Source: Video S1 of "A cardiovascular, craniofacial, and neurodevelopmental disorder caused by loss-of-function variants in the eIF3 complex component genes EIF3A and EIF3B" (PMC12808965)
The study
The authors describe people carrying variants in EIF3A or EIF3B, which encode core subunits of the eIF3 translation initiation complex. They use CRISPR-Cas9 to make zebrafish mutants in the orthologous genes eif3s10 and eif3ba, and examine how embryos and their hearts develop and work.

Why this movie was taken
It is most likely the wild-type reference for comparison with homozygous eif3s10 and eif3ba mutants at the same age. A live zebrafish embryo, 3 days post-fertilization, is filmed by fluorescence on a Zeiss Axio Zoom microscope. Blood is visualized by the transgenic reporter Tg(gata1:dsRed), shown here in greyscale: bright spots are labelled blood cells. Single panel, whole embryo in view. Scale bar 200 µm. About 220 frames; no clock is printed and the frame interval for this movie is not stated.

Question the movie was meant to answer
Do the labelled blood cells move in this embryo, and if so, where and how?

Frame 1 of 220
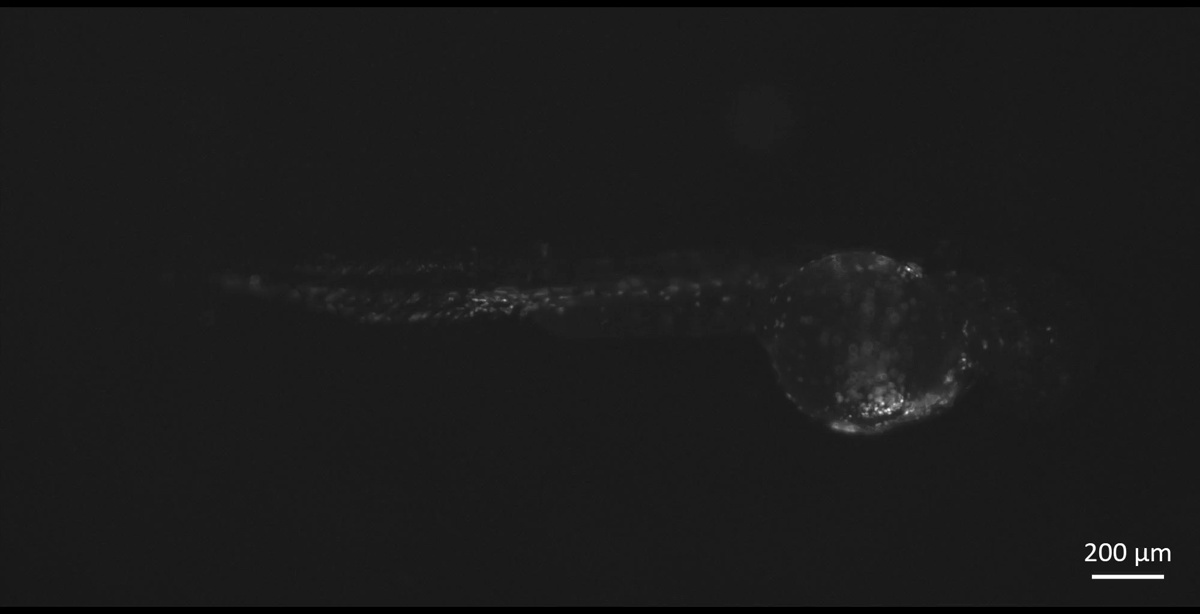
The embryo's circulation is a closed loop: the heart, tucked between head and yolk, pumps blood through the aorta to trunk and tail, and veins return it. At this age the common cardinal veins carry much of that return across the yolk surface to the heart's inflow. Gata1:dsRed marks erythroid cells, mostly primitive red cells at 3 days, so it serves as a tracer of flow. eIF3 helps load ribosomes onto mRNA; the experiment asks whether losing a core subunit impairs heart development and pumping, and this embryo is probably the wild-type reference.

Labelled cells already occupy much of the loop. They line the axial vessels of trunk and tail, densest in the ventral tail, where the caudal vein and blood-forming caudal tissue lie. That alone is weak evidence of flow, because primitive red cells arise in the trunk's intermediate cell mass (PMC10415360) and could have stayed near it. Cells over the ventral yolk, along its edge toward the heart and, sparsely, in the head are better evidence that circulation has carried them away. A thinner dorsal row could be red cells in the dorsal longitudinal vessel or stationary fluorescent cells. The bright ventral yolk collection fits blood in the common cardinal vein, though pooling would look similar, and a single frame cannot show whether the heart is driving flow now.

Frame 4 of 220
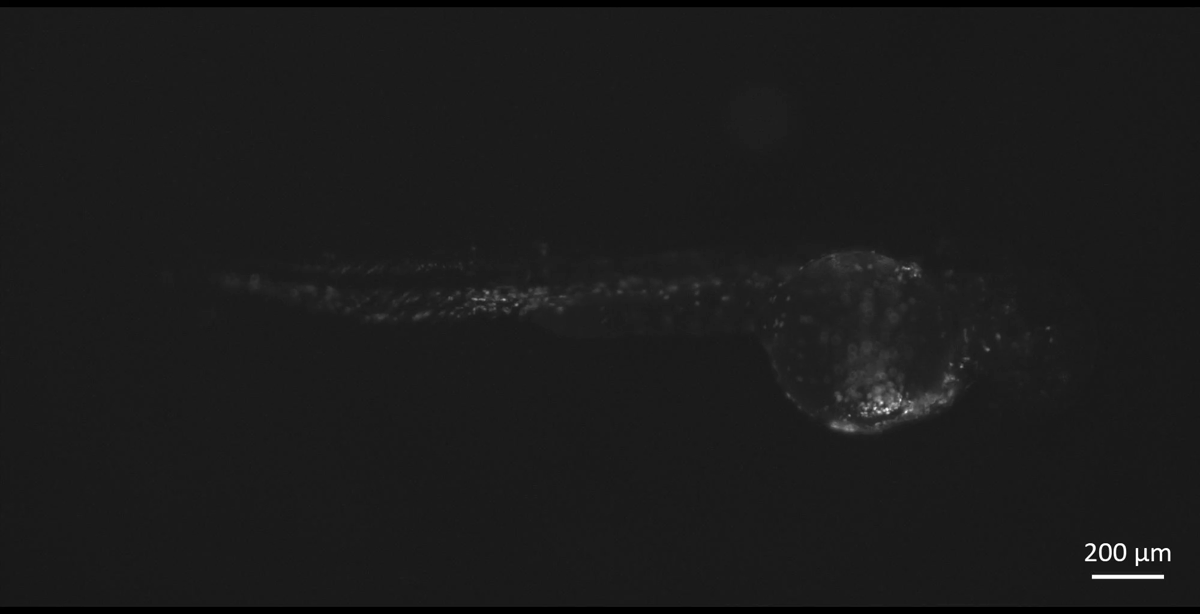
The heart is finishing a stroke, and blood is moving around the whole loop. At the front of the yolk, the few red cells left in the region where the inflow meets the heart stretch into short streaks and separate, while blurred blood stays full on the inflow side. Streaking means cells moved during the exposure. A forward compartment nearly empty beside a full inflow side fits the end of ejection, though the unlabelled heart wall cannot be seen and three frame steps cannot establish a rhythm.

The tail shows the matching arterial and venous streams. Cells in the caudal artery travel tailward and decelerate from about 17 to 9 µm per frame, as expected when a pressure pulse fades. In the more ventral caudal vein, cells travel the opposite way, toward the head, at roughly 4 µm per frame. The ventral yolk collection keeps its arrangement, so blood there is slow. Several labelled spots just behind the yolk hold position beside these moving streams, so they probably lie outside them.

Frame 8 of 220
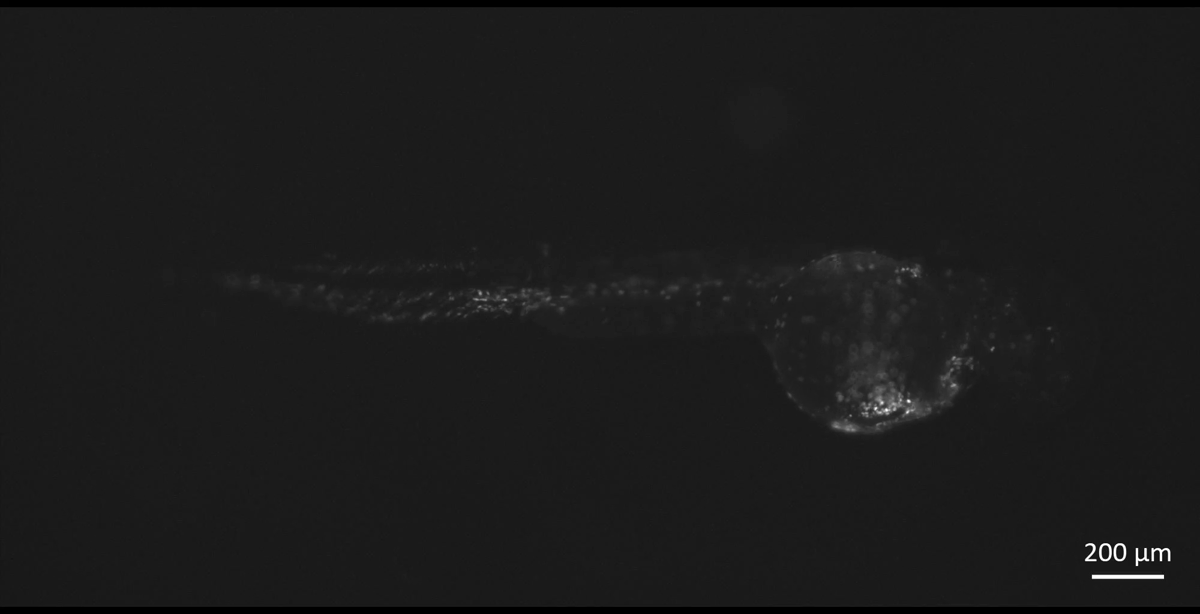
The heart is refilling the forward compartment for its next stroke. The blood at the ventral front of the yolk, beside the inflow, advances along the yolk's front edge toward the head over successive frames. By the current frame the red cells pack the forward region, while the stretch they left has thinned. Emptying of one compartment as the next fills fits the atrium contracting and passing blood to the ventricle, but the chamber walls and valve are unlabelled, so those identities are a guess. The last note caught this forward region almost empty; its filling now is the opposite phase, which strengthens the case for a beat, though part of one cycle cannot set a rate.

The arteries are between pulses. Cells in the caudal artery still move tailward, but at only about 5 µm per frame, less than a third of the speed at the start of the movie, while the caudal vein keeps carrying cells headward. The ventral yolk collection feeding the heart barely rearranges over these few frames, so its blood moves slowly. The spots just behind the yolk hold position.

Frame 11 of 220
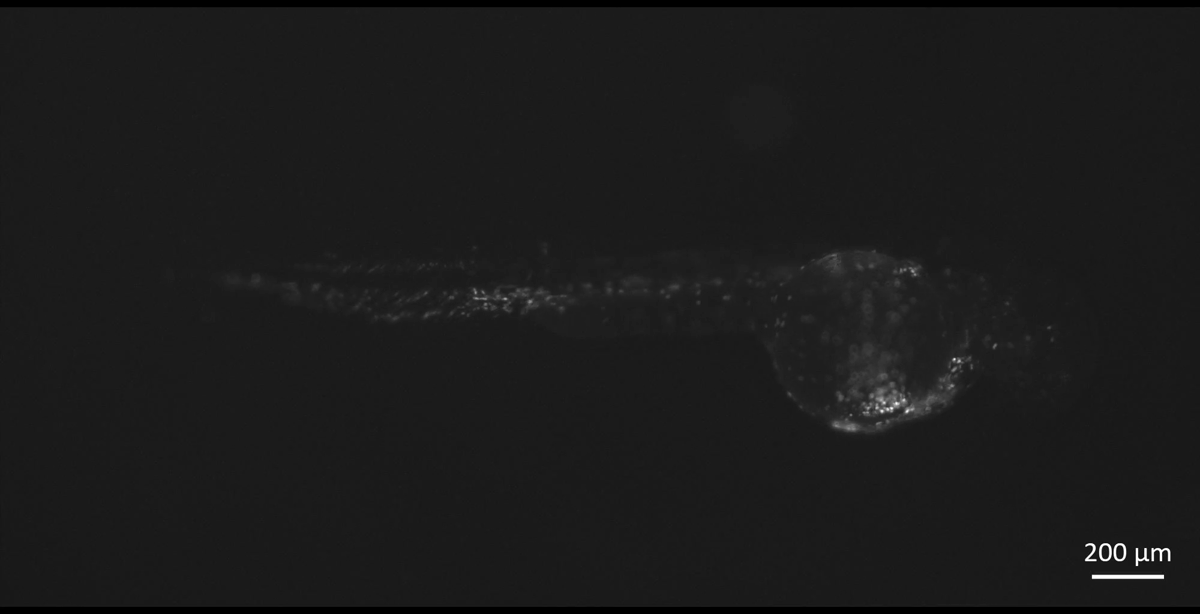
The heart seems to pause with its forward compartment full, just before it ejects. The red cells packed at the front of the yolk stay together, shifting only slightly toward the head, and the compartment holds as much labelled blood now as three frames ago. Behind them, the stretch that had thinned begins to fill again with a diffuse haze continuous with the ventral yolk blood. Haze rather than separate spots fits cells moving during the exposure, or lying deeper and out of focus. This fits a loaded ventricle about to contract while the relaxing atrium already takes in venous blood, although the unlabelled walls still leave chamber identity a guess.

The arteries agree that ejection has not yet begun. Cells in the caudal artery creep tailward at about 4 µm per frame, the slowest so far, while venous cells continue headward. Slow flow at the moment of greatest filling is what a pump produces at the end of its filling phase. The ventral yolk collection barely shifts, and the spots behind the yolk stay put.

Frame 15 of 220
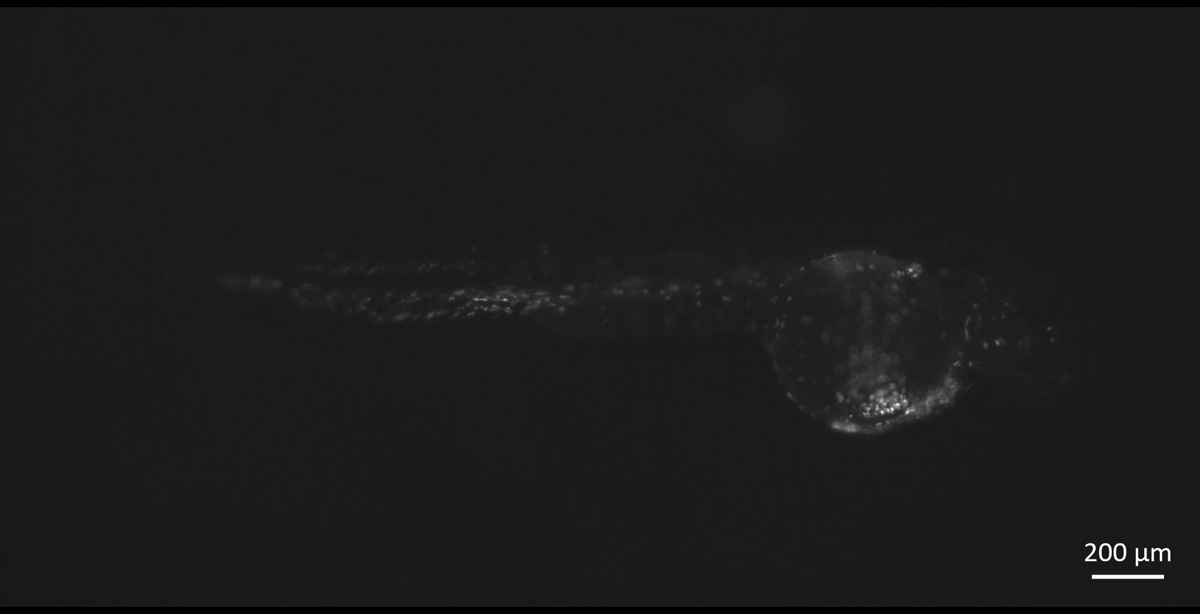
The heart ejects, pushing blood out of the forward compartment. The red cell cluster nearest the head shrinks step by step, until only a few cells remain by the current frame. As it empties, thin curved streaks appear just beyond it, between the front of the yolk and the head. Each is much longer than a red cell, so the cells there are moving fast during the exposure, probably through the outflow tract into an arch artery.

The tail answers almost at once. Cells in the caudal artery accelerate tailward from about 6 to nearly 19 µm per frame as the forward compartment empties. A surge away from the heart, timed to that emptying, is strong evidence that this compartment is the ventricle and that its stroke drives the aorta. Headward flow in the caudal vein changes far less, as expected where the pulse has been damped.

Behind the emptying compartment, the blurred blood on the inflow side broadens, extending the refilling seen in the last note and supporting two chambers working in turn. The ventral yolk collection and the spots behind the yolk still hold their arrangement.

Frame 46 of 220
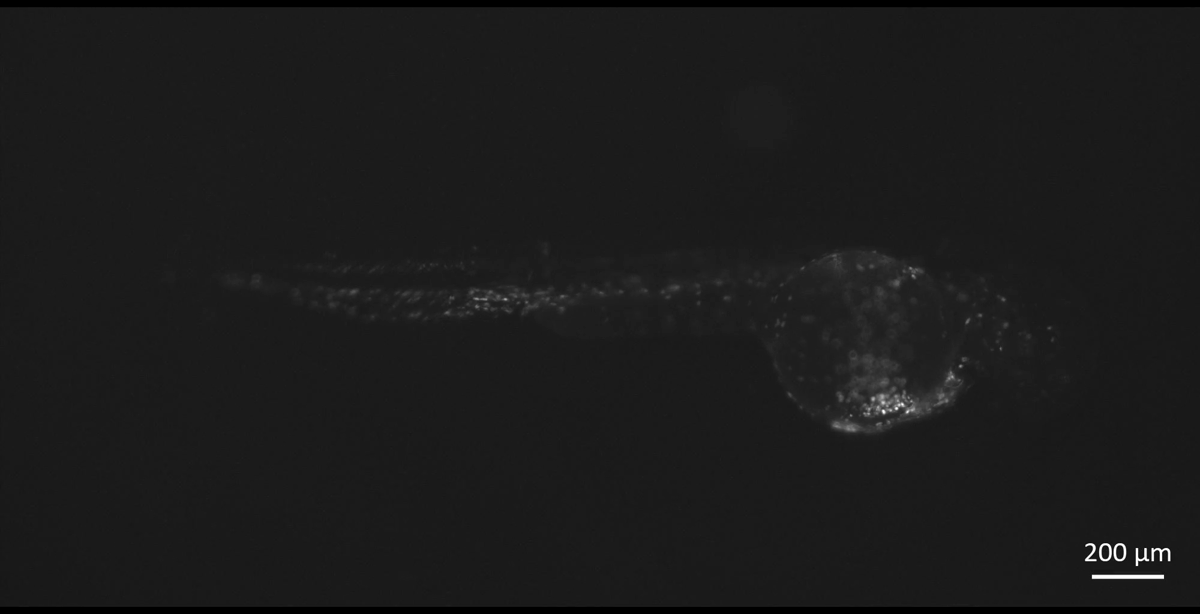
The heart is beating repeatedly and moving blood in a consistent order. Blurred blood on the inflow side advances along the front of the yolk, red cells pack into the forward compartment, and that cluster shrinks to a few cells as the inflow side fills again. The sequence recurs about every 14 frames, and each emptying is followed within a frame or two by a tailward surge in the caudal artery. No rate can be given without the frame interval. Packing takes only a few frames, which fits a brisk atrial stroke loading the ventricle.

Flow in the outflow vessel is not one-way. As the cluster shrinks, a long streak runs from the heart toward the head, then breaks into separate cells. By the current frame these cells have slipped back roughly 20 µm toward the heart, while tail arterial cells keep moving tailward. An imperfectly closed outflow or recoil of its wall could cause this; the unlabelled valve leaves the cause open.

Blood in the ventral yolk collection has changed its arrangement while keeping its outline, so its cells creep rather than stand still. The spots at the rear yolk edge stay fixed.

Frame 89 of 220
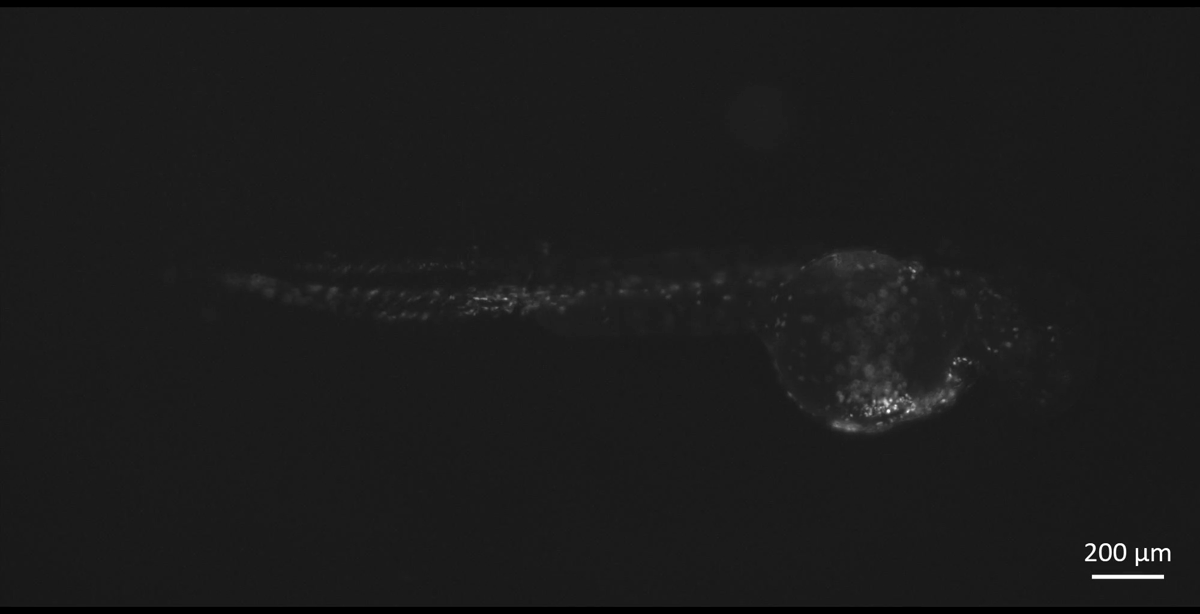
The heart is keeping a steady beat. Blood passes through the same order of filling and emptying, again in about 14 frames, so the rhythm has held over three more beats with no sign of slowing or skipping. Red cells pack into the forward compartment within about four frames, then leave over the next several as the inflow side fills again. A faint curved streak appears between yolk and head as emptying starts, strengthening the case for ejection. Each emptying sends a tailward surge along the aorta into the caudal artery, where cells speed up three- to fourfold and then slow without reversing.

The ventral collection keeps its outline and nearly its brightness, so blood is not obviously accumulating there; return probably balances output. A dim column of blurred cells descends across the yolk to it, fitting the common cardinal vein. Cells at mid-yolk creep ventrally by about 14 µm per beat, so the collection's stable outline hides turnover. A few spots at the rear yolk edge do stay fixed.

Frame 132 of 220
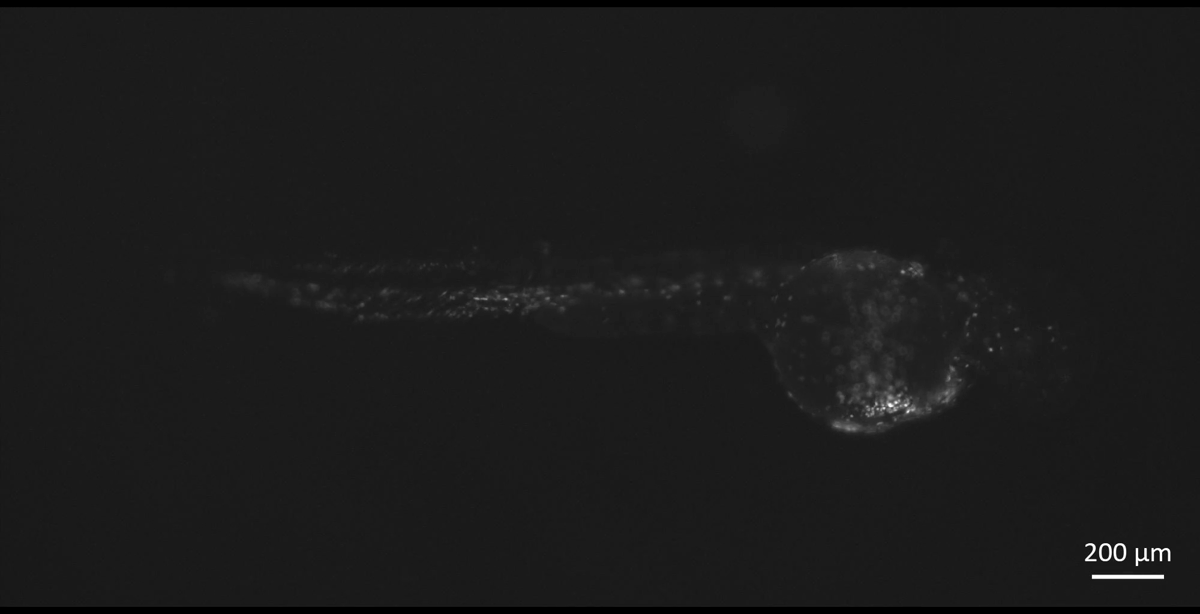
The heart is sustaining pulsatile output, and the circulation looks close to steady state. About three beats after the last note, red cells still pack into the forward compartment within about four frames and leave over the next several, completing the cycle in about 14 frames. Every stroke is again matched by a tailward surge in the caudal artery.

This cycle shows the outflow vessel in detail. As the packed cells thin out, long curved streaks run from the heart toward the head, then shorten to dashes and finally to separate spots as the inflow side refills. Those spots then slip back a short way toward the heart. Cells here therefore surge during ejection and partly retreat afterward, so each stroke's net advance is smaller than the streaks suggest. Whether any blood re-enters the ventricle cannot be seen.

The ventral yolk collection is no larger, the dim column feeding it keeps creeping ventrally, and trunk, tail and head remain supplied. Return thus appears to match output, with no progressive pooling or emptying of the vessels.

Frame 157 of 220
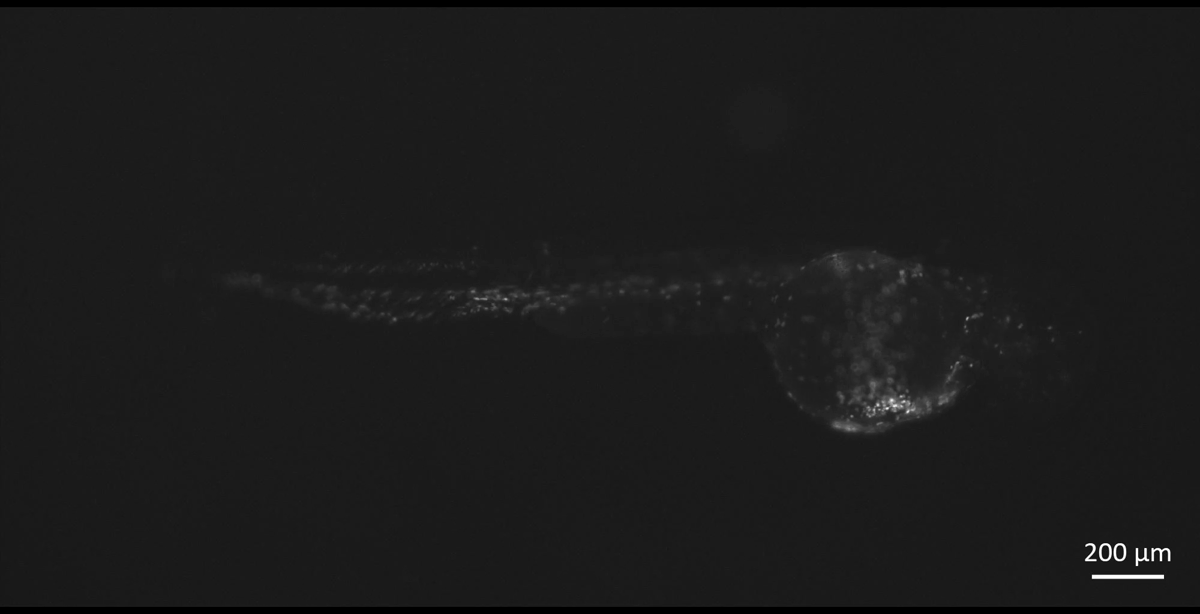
The heart keeps the same cycle, about two beats after the last note, and red cells again leave the forward compartment in a way that fits ejection. They draw into it over about five frames, stay packed briefly, then dwindle as a long curved streak appears just ahead, together with another surge in the caudal artery. By the current frame a short, bent chain of mostly separate cells lies along that path, beyond the yolk. This looks like a fast surge slowing in an outflow or arch vessel.

The venous side shows its supply route. Red cells reach the dorsal front of the yolk from the head side, gather there, and leave one after another as a slanting row that creeps ventrally into the dim column crossing the yolk. The movement is slow enough to follow bright cells along it. This is what anterior cardinal blood turning into the common cardinal vein should look like, and it explains why the group loosens: its cells are passing through. The ventral collection and tail supply are essentially unchanged, so return still appears to balance output.

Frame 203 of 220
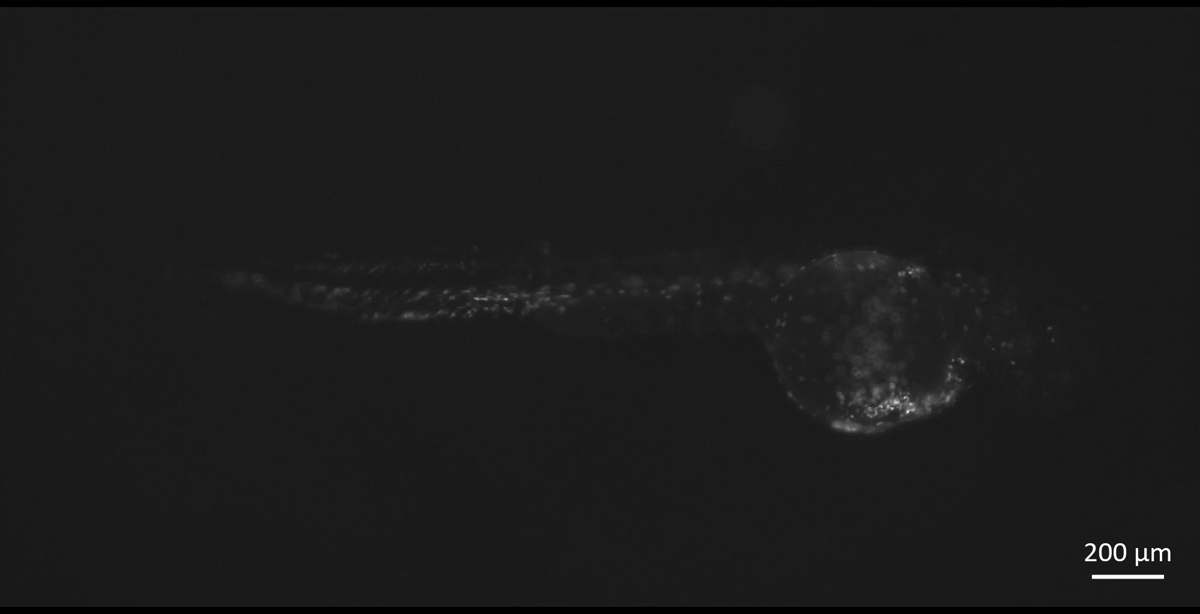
The heart is still cycling blood about three beats later, at the same roughly 14-frame period and with no loss of rhythm. Blurred streaks rise from the inflow side, red cells pack into the forward compartment within about four frames, then thin to a few cells over a longer phase. Filling is thus brief and emptying more drawn out, fitting an atrial stroke followed by ventricular ejection. The bent chain of cells left in the outflow vessel by the earlier stroke slid back some tens of micrometres toward the heart, then was swept onward by the next ejection, so backward movement did not trap those cells. On the latest beat only a faint streak and a few dim cells mark that path, probably because fewer labelled cells passed through in focus.

In the tail, red cells form two roughly parallel streams with opposite directions: a pulsing tailward one in the caudal artery and a steadier headward one in the caudal vein. The group at the dorsal front of the yolk looks compact again as new cells replace those that left. A few spots behind the yolk remain fixed, probably outside the stream. The ventral collection has dimmed by about a tenth, arguing against progressive venous backup.

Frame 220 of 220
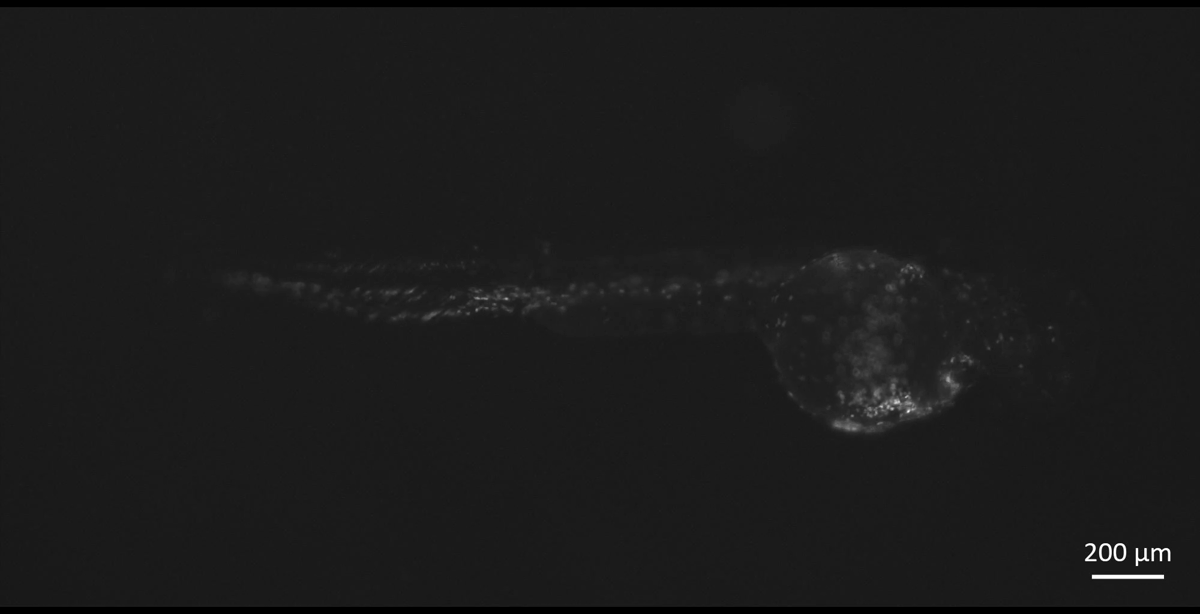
The heart completes one more beat and begins another as the movie ends. Red cells stream from the inflow side into the forward compartment, spread into a ring around an emptier centre, then dwindle to a few while the inflow side refills. In the current frame, blood again funnels through a bright, blurred neck between the two regions, about 14 frames after the last such transfer. Cells converging there and fanning out beyond fit atrial contraction forcing blood through the atrioventricular canal into a relaxing ventricle, although the walls and valve remain unlabelled.

The stroke within this interval again drove a surge down the caudal artery, reaching about 15 µm per frame before slowing, while the caudal vein kept returning cells headward. The column crossing the yolk persists, and the ventral collection has not grown. A pair of spots at the rear yolk edge stays fixed, so not every labelled cell circulates. Overall, this embryo has rhythmic, sustained circulation through artery and vein, a useful reference for judging the mutants; heart rate, stroke volume and valve leakage remain unmeasured.

